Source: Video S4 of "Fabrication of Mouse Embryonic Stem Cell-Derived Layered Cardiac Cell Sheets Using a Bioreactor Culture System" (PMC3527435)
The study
The authors grow mouse embryonic stem (ES) cells as embryoid bodies in a stirred bioreactor, differentiate them into cardiomyocytes, select these with the drug G418, and use them to build cardiac cell sheets.

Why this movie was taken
It looks at living tissue made by stacking three sheets. For sheets, cardiomyocytes from R1 mouse ES cells (neomycin resistance under the α-myosin heavy chain promoter) are mixed with fibroblasts at about 8:2 and cultured for 2 days on temperature-responsive dishes; sheets are released by lowering the temperature and layered with a gelatin stamp. The view is a single panel that looks like ordinary transmitted light, with no fluorescent marker apparent; the imaging mode is not stated. No stimulation is described. There are 301 frames; no clock or scale bar is visible, and frame interval, magnification and time after layering are not given.

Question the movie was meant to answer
Does the triple-layered sheet show any movement of its own, and if so, where in the field and with what timing?

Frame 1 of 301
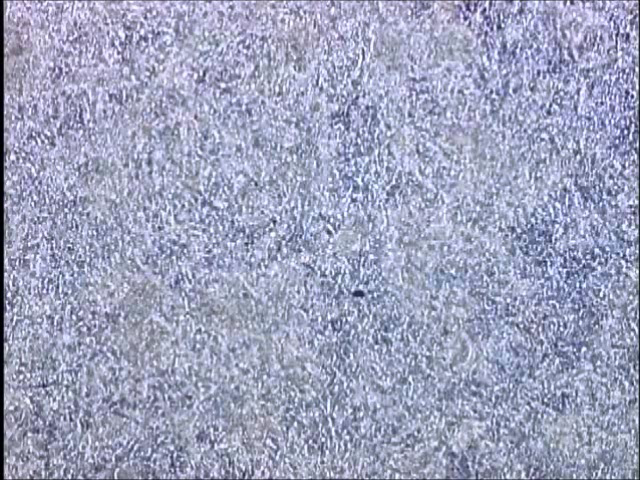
Three stacked sheets of mouse ES cell-derived cardiomyocytes, mixed with roughly one fibroblast for every four muscle cells, form a continuous living tissue that fills the field with densely packed, refractile cells and no open gaps. G418 spared cells whose α-myosin heavy chain promoter was active, so most of the muscle cells should carry contractile sarcomeres. Fibroblasts supply matrix and cohesion, and release by cooling rather than enzymes leaves that matrix and the cell junctions intact, which lets one sheet adhere to the next.

In immature cardiomyocytes generally, pacemaker currents and calcium cycling in the sarcoplasmic reticulum trigger action potentials without any outside stimulus. Calcium entry then releases stored calcium, myosin pulls on actin, and gap junctions pass the excitation to neighbours. The movie tests whether the stack moves by itself, and whether its regions move together, which would suggest electrical coupling, or independently.

A single frame cannot show whether the tissue is contracting or at rest. Cells run in short, locally aligned streaks in places, while smoother, lower-contrast patches probably reflect differences in thickness or focus through the layers. Transmitted light superimposes all three sheets, so neither cell type nor layer can be assigned here.

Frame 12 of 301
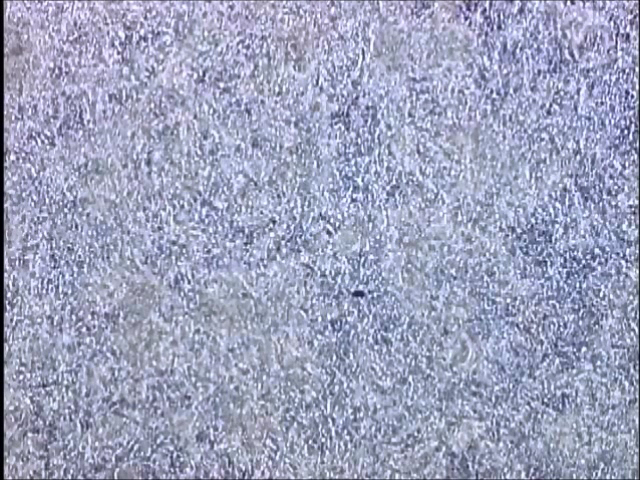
The layered tissue is already beating on its own. It starts the movie in a contracted state and slackens by frame 3. Around frame 6 cells in an upper group, on the far side of the pale patch from the dark fleck, are drawn together again, and within a frame a lower group, beside the fleck on its other flank, shortens too. Both recoil over the next three or four frames. By frame 12 a third, weaker set of cells near the left margin is shortening while the upper group rests.

The movement is small, about one part in 500 of the field's width, but it converges on fixed centres and reverses, as expected when released calcium engages myosin and is then pumped away, letting stretched matrix and neighbours restore the shape. Migration would not reverse within a few frames. No stimulus is described, so the beat is probably spontaneous.

The third set contracting while the upper group is relaxed already suggests more than one independently timed region. With so few beats, that could still be a slow wave crossing the stack.

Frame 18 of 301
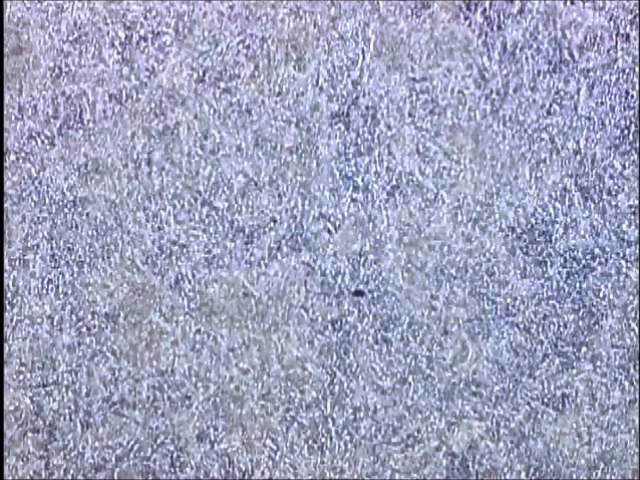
The lower group contracts by itself at frames 13 to 14, just after the left-margin cells, and pulls the tissue between the pale patch and the fleck toward it. The upper group is relaxed, even slightly stretched, at that moment. By frame 18 the roles have reversed: the lower cells have lengthened and the upper group shortens, dragging the same intervening tissue the other way.

Two opposite pulls five frames apart cannot come from stage or focus movement. They show two centres of active shortening joined mechanically by matrix and cell junctions. Stretch of one group while the other contracts also shows that the cells at rest are being moved passively.

The sequence left margin, lower group, then upper group could be excitation travelling slowly through a poorly coupled path. Equally, each group may have its own pacemaker and merely happen to fire in that order. The upper group has waited about 12 frames since its beat at frame 6, while the lower fired in between.

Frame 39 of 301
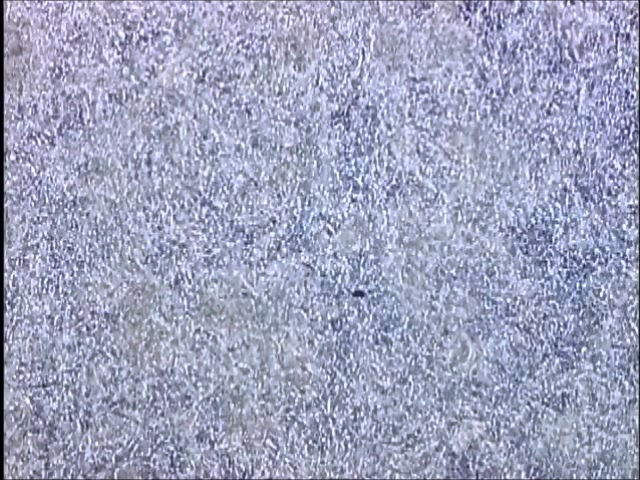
The upper group settles into a steady rhythm, contracting near frames 24, 29 and 35 after its beat at 18. The intervals are 5.5 to 6 frames, and each beat rises within one or two frames and relaxes over three or four. Fast shortening with slower recoil is what calcium release followed by reuptake would give. Cells from several sides converge on the group's centre, and two satellite patches shorten with it within a frame, so this part of the stack behaves as one well-coupled unit. By frame 39 it is again relaxed.

The lower group makes no active contraction here; it lengthens slightly each time the upper group pulls. The left-margin cells twitch weakly near frames 21 and 38. The upper group therefore keeps its pace without a lower-group beat to trigger it, which favours its own pacemaker over drive from the lower cells.

Tissue at the far right margin shows no comparable movement. It may lack active muscle, or may twitch too little to register through three layers.

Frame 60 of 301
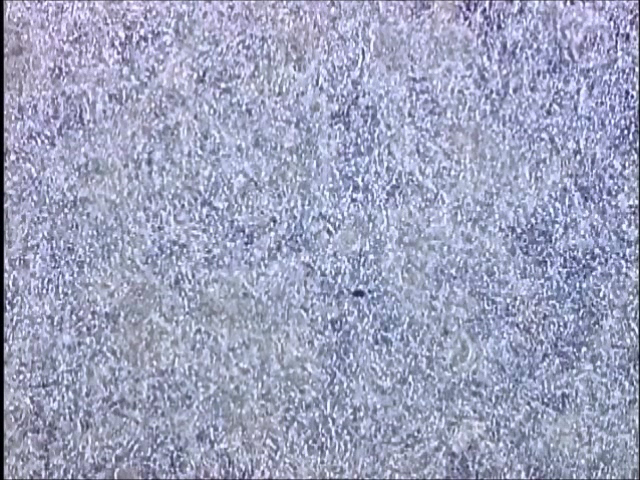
The upper group beats at about frames 41, 53 and 59 and is still contracted at frame 60. The wait between the first two, about 12 frames, is twice its usual interval, as if one beat had been dropped. That could be a pacemaker impulse that failed to escape into the surrounding muscle, or a pause in the pacemaker itself.

The lower group now joins in, shortening within a frame or so of the upper at about 42 and again near 58. The left-margin cells fire near frame 50, during the pause, and the upper group resumes two to three frames later. They fire again at 57, followed by the lower group at 58 and the upper at 59. This order would suit excitation travelling from the left flank through the lower cells to the upper group.

Coupling seems intermittent: the groups can beat almost together, although the lower cells were silent through earlier upper beats. Fibroblasts between muscle cells probably contribute, since a single interposed fibroblast slows conduction by about tenfold in other cultures (PMC3123623).

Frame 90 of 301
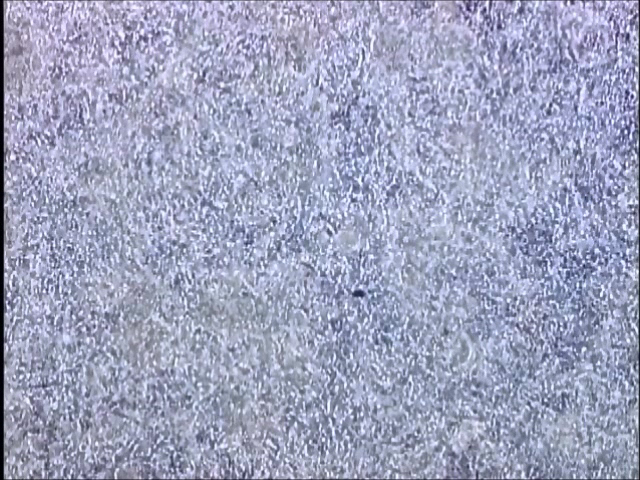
The upper group beats five more times, near frames 65, 71, 76, 81 and 87, at intervals of 5 to 6 frames. It keeps its rhythm after the dropped beat, so the earlier pause did not change the pace for long. By frame 90 it is partly relaxed.

The lower group follows only some of these beats. It shortens almost together with the upper group near 65 and about a frame behind it near 71 to 72. It is silent around 76 and 81, then fires alone near 85, between two upper beats. When it contracts alone it pulls the tissue between the groups back toward itself, so the same cells are tugged alternately both ways.

This drifting relation is what two pacemakers with weak, unreliable coupling would show. One fully coupled syncytium would keep a fixed delay. A single source with block on the path to the lower group could also drop beats, but the out-of-step beat near 85 fits that less easily.

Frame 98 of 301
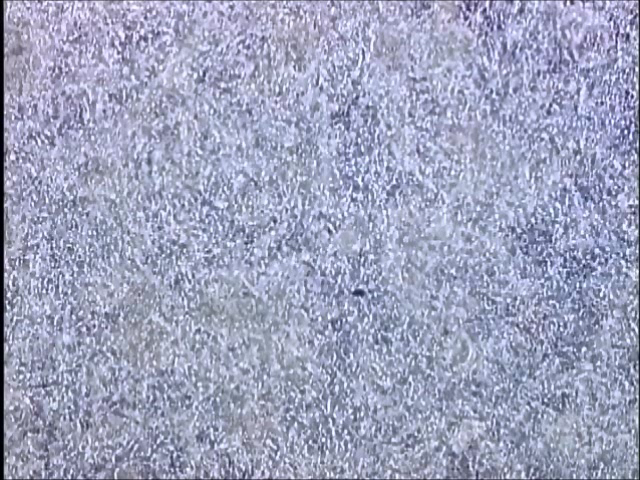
The upper group contracts near frames 92 and 98, still about 5.5 to 6 frames apart, and is drawn in at frame 98 when the interval ends. Cells on its left, above and below it all converge on the centre, and the satellite patches shorten in the same frame or the next. So fast a spread within this region points to good electrical coupling there, probably through gap junctions.

The lower group does not fire in either beat. It is lengthened slightly as the upper cells pull on it, then recoils. The mechanical link between the two groups therefore works on beats when excitation evidently does not cross, or does not bring the lower cells to threshold.

Shortening at the upper centre takes roughly 2% of the local area at each peak. That is a modest contraction, as might be expected where immature muscle, fibroblasts and three stacked layers load one another, though the image sums all layers and one sheet could be shortening more than the others.

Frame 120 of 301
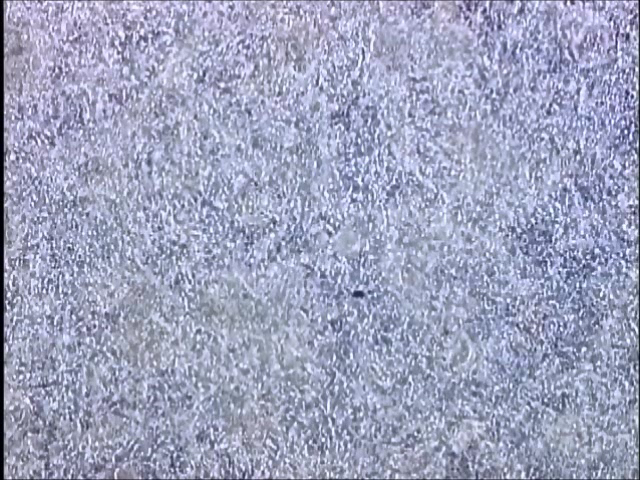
The upper group relaxes from its beat at frame 98 by about 102, and then the beating groups rest together until about frame 110. The upper interval, 12.4 frames, is again close to twice the usual one. No clear contraction of the lower or left-margin cells fills this gap, so the pause affects all the visible beating groups.

Beating resumes in the upper group near 110, followed by the lower about two frames later. The pair repeats at about 116 and 118, leaving the lower cells shortened and the upper relaxed at frame 120. A similar delay on two successive beats would suit excitation passing from upper to lower through a slow bridge. Two pacemakers at similar rates could look the same for a few beats, and stretch of the lower cells by the upper contraction might also help trigger them.

Each beat now rocks the intervening tissue first toward the upper group and then back toward the lower one.

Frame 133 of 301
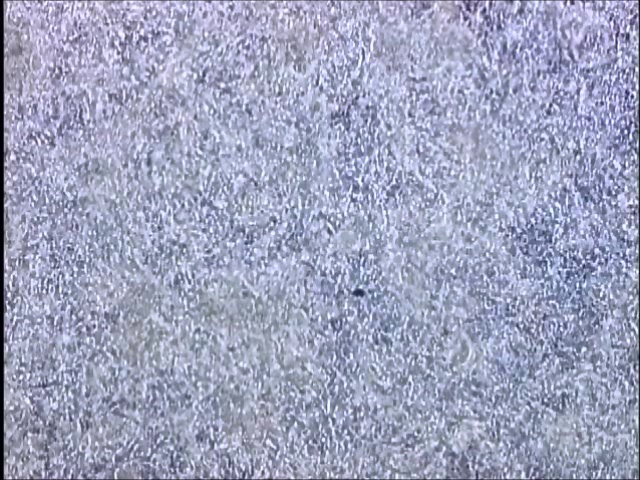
The upper group contracts near frames 122, 127 and 133, holding its 5-to-6-frame pace. The lower group fires once more in the gap, near 124 to 125, about three frames after the upper beat at 122. It then misses the next two. Its delay has lengthened from about two frames and then conduction, if that is what links them, has failed, a pattern like progressive block across a weak bridge.

At frame 133 the upper cells draw the tissue beside the pale patch toward themselves and away from the lower group, which is stretched rather than contracting. The left-margin cells twitch near 124 and again at 132 to 133, so muscle at the flank is active without a lower-group beat accompanying the second event.

Three regions are therefore active with changing phase. The layers remain mechanically continuous, but the field is not beating as a single electrical unit. A drifting pair of pacemakers remains an alternative to block.

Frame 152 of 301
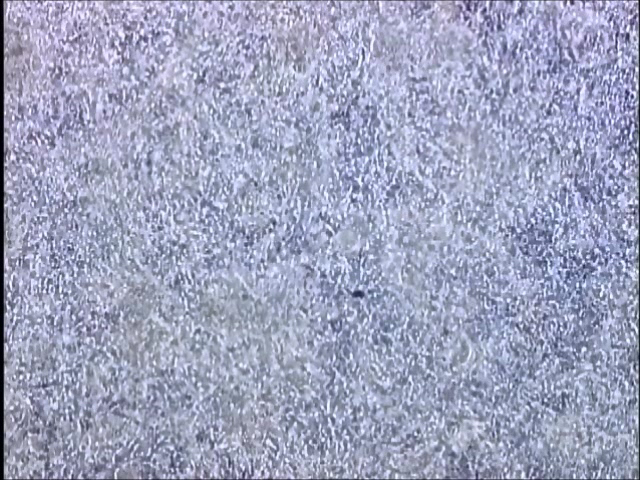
Upper and lower groups now alternate in a regular see-saw. They start together near frame 138, then the upper leads at about 144 and 150 with the lower following some two frames later, near 146 and 152. The left-margin cells fire near 137, 145 and 151, each time about a frame before the lower group.

Frame 152 is a contraction of the lower group: the cells between the pale patch and the fleck are pulled toward it while the upper centre relaxes. The tissue thus shortens in one region as it lengthens in the other, which would waste much of the force that a synchronous patch could develop.

The repeated order from left margin to lower group suggests that excitation spreads along that route. Its relation to the upper group is less settled, since the delay has changed from zero to two frames within three beats. Transient capture between two similar pacemakers would fit, and fibroblast bridges in other cultures can lose and regain synchrony in this way (PMC3123623).

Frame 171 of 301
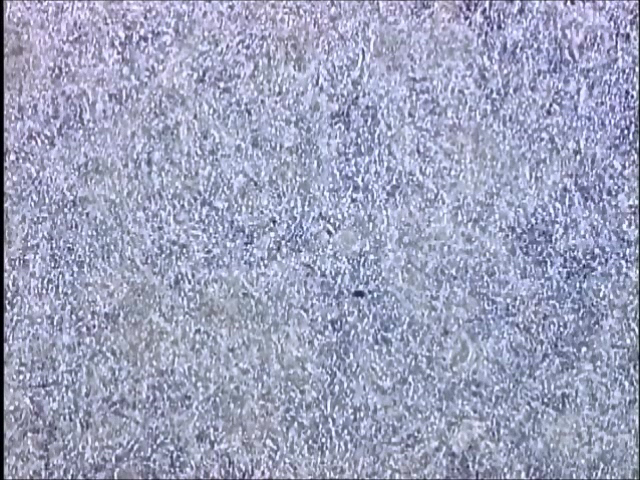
The tissue beats twice more and then stops. The upper group contracts near frames 155 and 161, with the left-margin and lower cells firing between them at about 158 to 159. After the upper peak at 162 no region begins another contraction, and by frame 171 the usual beat has been missed by several frames.

Frame 171 is therefore a rest. Its cells look crisp and crowded because they are holding still, which lets the compressed image build up detail; they are not being pulled together. The remaining displacement is falling slowly toward the relaxed shape, although some of that slow tail may come from compression rather than from myosin.

The stop includes all the groups, soon after a run of rapid alternating beats. Such runs can suppress pacemaker cells in other heart tissue, partly by loading them with sodium and strengthening outward pump current, and that is one possible explanation. Failure of a shared pacemaker, or block around it, is another. A change in the bath cannot be excluded.

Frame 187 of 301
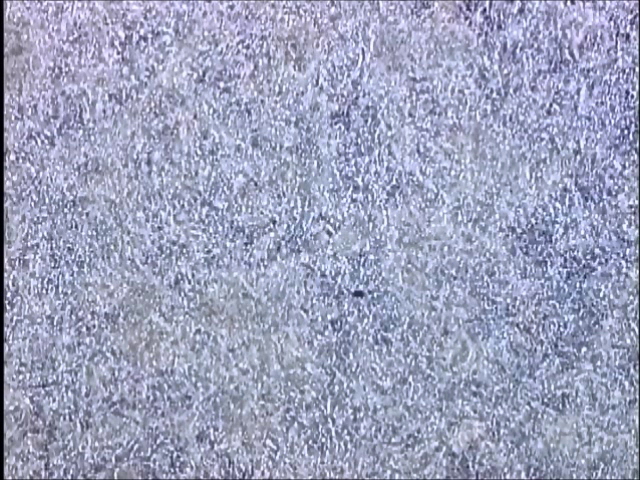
The stack stays quiescent through nearly all of this interval, extending the rest that began after frame 162 to about 24 frames, roughly four of the upper group's usual cycles. The cells ease the last little way to their relaxed arrangement and are almost motionless by frame 180. This gives the clearest view of the resting tissue, and confirms that the earlier displacements were beats rather than constant shimmer.

At frame 187 the lower group breaks the silence with a weak contraction, drawing the tissue beside the fleck toward itself while the upper group is still relaxed. The first beat after the pause thus arises away from the region that has been fastest. Probably local pacemaker cells, or a spontaneous calcium release, reach threshold there once faster drive has stopped.

A shared pause followed by a local restart implies some influence common to the groups, electrical, mechanical or through the medium. It does not say which. The tissue has not died or torn, since it returns to contraction with its arrangement intact.

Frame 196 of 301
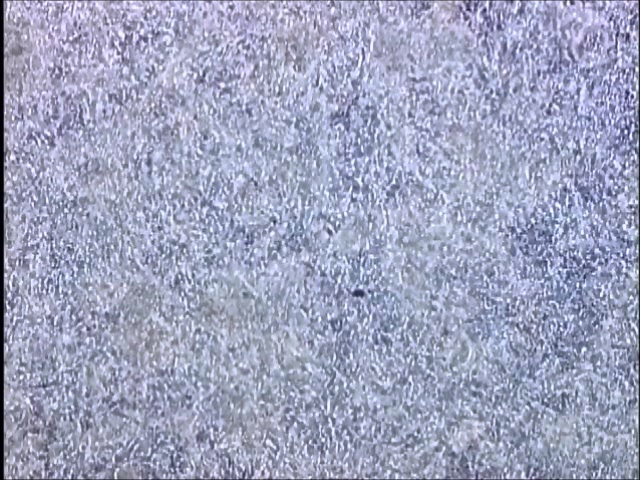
The upper group restarts near frame 189, about two and a half frames after the lower group broke the long rest. The upper pause has lasted nearly 28 frames. In the next cycle the lower and left-margin cells fire first, near 193 to 194, and the upper follows at 195 to 196, so frame 196 shows it contracted and the lower group relaxing.

Twice in succession, then, the lower group leads by about two frames. Before the rest it usually trailed or was out of step. Such a swap would suit two weakly coupled pacemakers in which whichever recovers first can recruit the other. Conduction from the lower cells to the upper is plausible, but a mechanical pull or independent firing could give the same order over two beats.

The return of beating at the same centres argues that the same muscle clusters recovered, and that the stop came from failed excitation more than from damage to their contractile machinery.

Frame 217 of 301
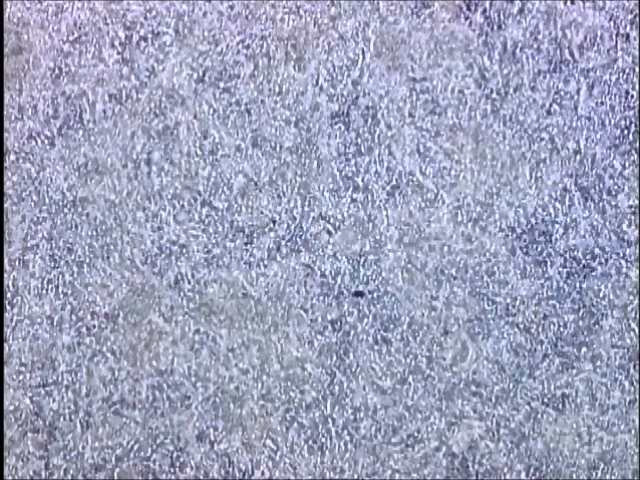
The upper group beats near frames 202 and 208, with intervals now a little longer, 6 to 6.4 frames, than most before the long rest. The lower group does not accompany the first, then contracts about two frames after the second, near 210. Left-margin cells fire near 201 and 209.

The upper group then falls silent again and is fully relaxed by frame 217, some 9 frames after its last onset. At 217 the left-margin cells have begun to shorten on their own, while the two larger groups have yet to move. The flank therefore keeps activity of its own when the dominant rhythm lapses, so its cells are not simply dragged by the larger groups.

Irregular beating of this kind has been recorded in embryonic stem cell-derived cardiomyocytes grown with adult cardiac fibroblasts, where reduced excitability was also found (PMC4736407). Fibroblasts may play the same part here, but the movie does not mark them.

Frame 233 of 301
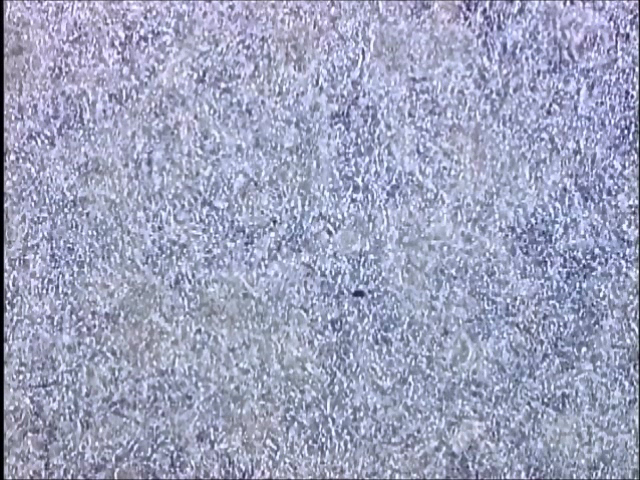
Contraction sweeps in from the left margin: after those cells fired at about 217, the lower group shortens near 218 and the upper near 219, ending an upper pause of nearly 12 frames. That ordered start, about a frame per step, is among the best evidence so far for excitation crossing from one group to the next, and the upper group may have been recovered and ready after its missed beat.

The upper group then beats near 226 and 233, at intervals of 6.4 to 6.8 frames. The lower cells skip 226 but contract together with the upper, or slightly ahead, near 232 to 233. Both are shortened at frame 233, so the tissue between them is pulled both ways and shifts less than it does in a solo beat.

Coupling thus again switches between present and absent on successive beats. Changes around frame 222 belong to relaxation of the beat at 219, whose recoil takes several frames as calcium is cleared and elastic tissue lengthens.

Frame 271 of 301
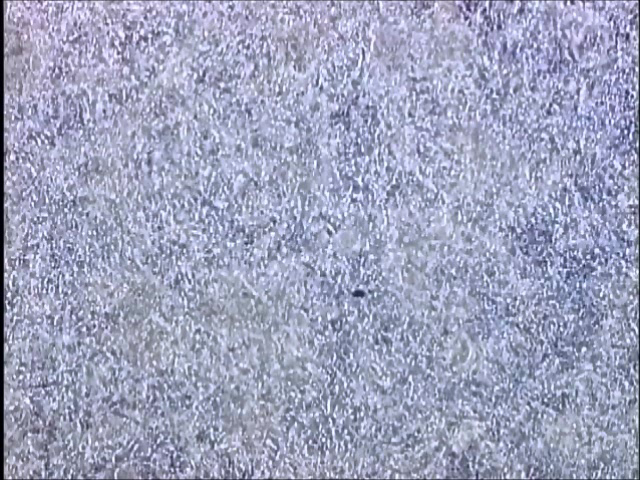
The upper group beats five times here, near frames 239, 250, 256, 262 and 268. All intervals are about 6 frames except the first, 11 frames, which is again almost double. During that gap the left-margin cells fire near 245, the lower group near 247 and the upper near 250, the same order as at the restart around 217 to 219, with longer delays.

The lower group also contracts with the upper near 239 to 240 and shortly before its beat at 262. It skips the upper beats at 256 and 268. At frame 271 the upper cells are relaxing and the lower group is about to move, so this softening is the interval between two groups' beats.

Pauses near twice the cycle length suggest dropped beats, either at the pacemaker or where excitation leaves it. A restart that comes from the flank suggests that, when the upper group misses, activity elsewhere can reach and reset it. A coincidence of independent rhythms cannot be excluded.

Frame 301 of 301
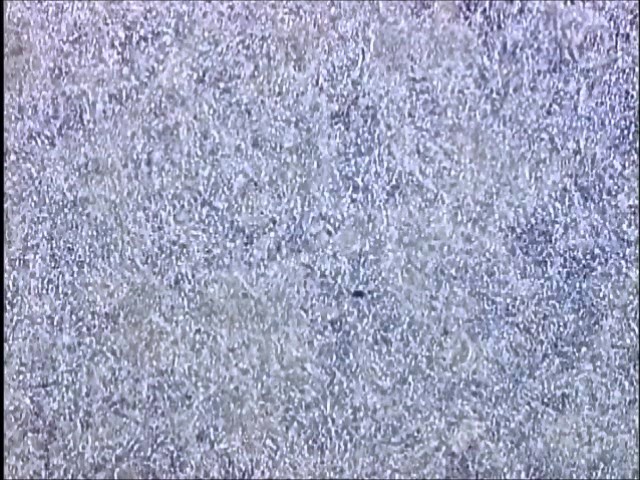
The stack is still beating when the movie ends. The lower group contracts near frame 272, and the upper follows near 275, then beats at 281, 292 and 298. The wait from 281 to 292 is again close to double the usual interval; the left-margin cells fire near 289 to 290, and the upper group resumes two to three frames later. The lower group gives a weak, partial beat near 283, then contracts clearly near 299, a frame or two after the upper, and is still shortened at 301.

The same centres shorten and recoil throughout, with no net migration, tearing or sliding visible. Preserved matrix and junctions evidently hold the tissue together against repeated opposing pulls.

The upper group has made 41 contractions since the opening one, mostly 5 to 7 frames apart. The lower made about 24, less regularly, and the far right margin showed none I could detect. Local coupling is good within the upper group and intermittent between groups. Whether the groups lie in the same sheet or in different sheets cannot be told from this view.

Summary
The tissue stacks three sheets of ES cell-derived cardiomyocytes and fibroblasts. In such muscle cells generally, pacemaker currents and calcium cycling trigger action potentials, released calcium lets myosin pull on actin, and gap junctions pass excitation on. SERCA then clears calcium, and elastic matrix and neighbouring cells restore the resting shape.

Over frames 1 to 301 the tissue beats repeatedly. An upper group of cells and its satellite patches shorten together, a lower group beside the dark fleck shortens on its own schedule, and weaker contractions arise near the left margin. Each beat rises in one or two frames and recoils over three or four, moving cells by at most about 0.3% of the field's width and shrinking the local area by roughly 2%. When one group contracts alone it stretches the other. All groups rest from about frame 163 to 186; the lower restarts first and the upper follows. No migration, tearing or sliding is visible.

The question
Yes, the triple-layered sheet moves by itself, and no stimulation is described. The upper group contracts 41 times after the opening beat. Its usual interval is about 6 frames (5.7 before the long rest, 6.2 after). Six pauses of 11 to 12 frames are close to double that interval, and the long one lasts about 28. The lower group beats about 24 times, irregularly: sometimes with the upper, sometimes two or three frames before or after it, and sometimes not at all. Each of these two groups visibly moves roughly a quarter of the field, while the far right margin shows no detectable beat.

Timing is nearly simultaneous within the upper group and variable between groups. Without a frame interval, no rate per minute can be given. The view cannot separate the layers, so it does not show whether the three sheets beat together.

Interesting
First, the groups behave like weakly coupled pacemakers. Synchrony, alternation and missed responses all occur, and a fixed delay never lasts. I am confident of the changing timing and less so of its cause. Fibroblast bridges slow conduction and can lose and regain synchrony in other cultures (PMC3123623), and adult cardiac fibroblasts make ES cell-derived cardiomyocytes beat irregularly (PMC4736407). Voltage imaging with connexin 43 and vimentin staining afterward would test whether fibroblast-rich seams separate the groups.

Second, five of the upper group's seven pauses end with activity at the left margin or in the lower group, one to three frames before the upper beat. Excitation may enter from there when the upper pacemaker falters. Confidence is moderate, because independent firing or stretch could mimic this. Pacing the left flank, with and without gap junction block or blebbistatin, would separate these causes.

Third, the beating groups fell silent together for about 24 frames after a run of fast alternating beats. The silence is clear; overdrive suppression, a failed shared pacemaker and a change in the bath are all guesses. Calcium imaging during longer recordings would show whether such pauses recur and whether they follow fast runs.

Double-layer rat cardiac sheets have appeared to beat in step in cross-section (PMC5668641). Cross-sectional imaging here could show whether the groups lie in different sheets or side by side.

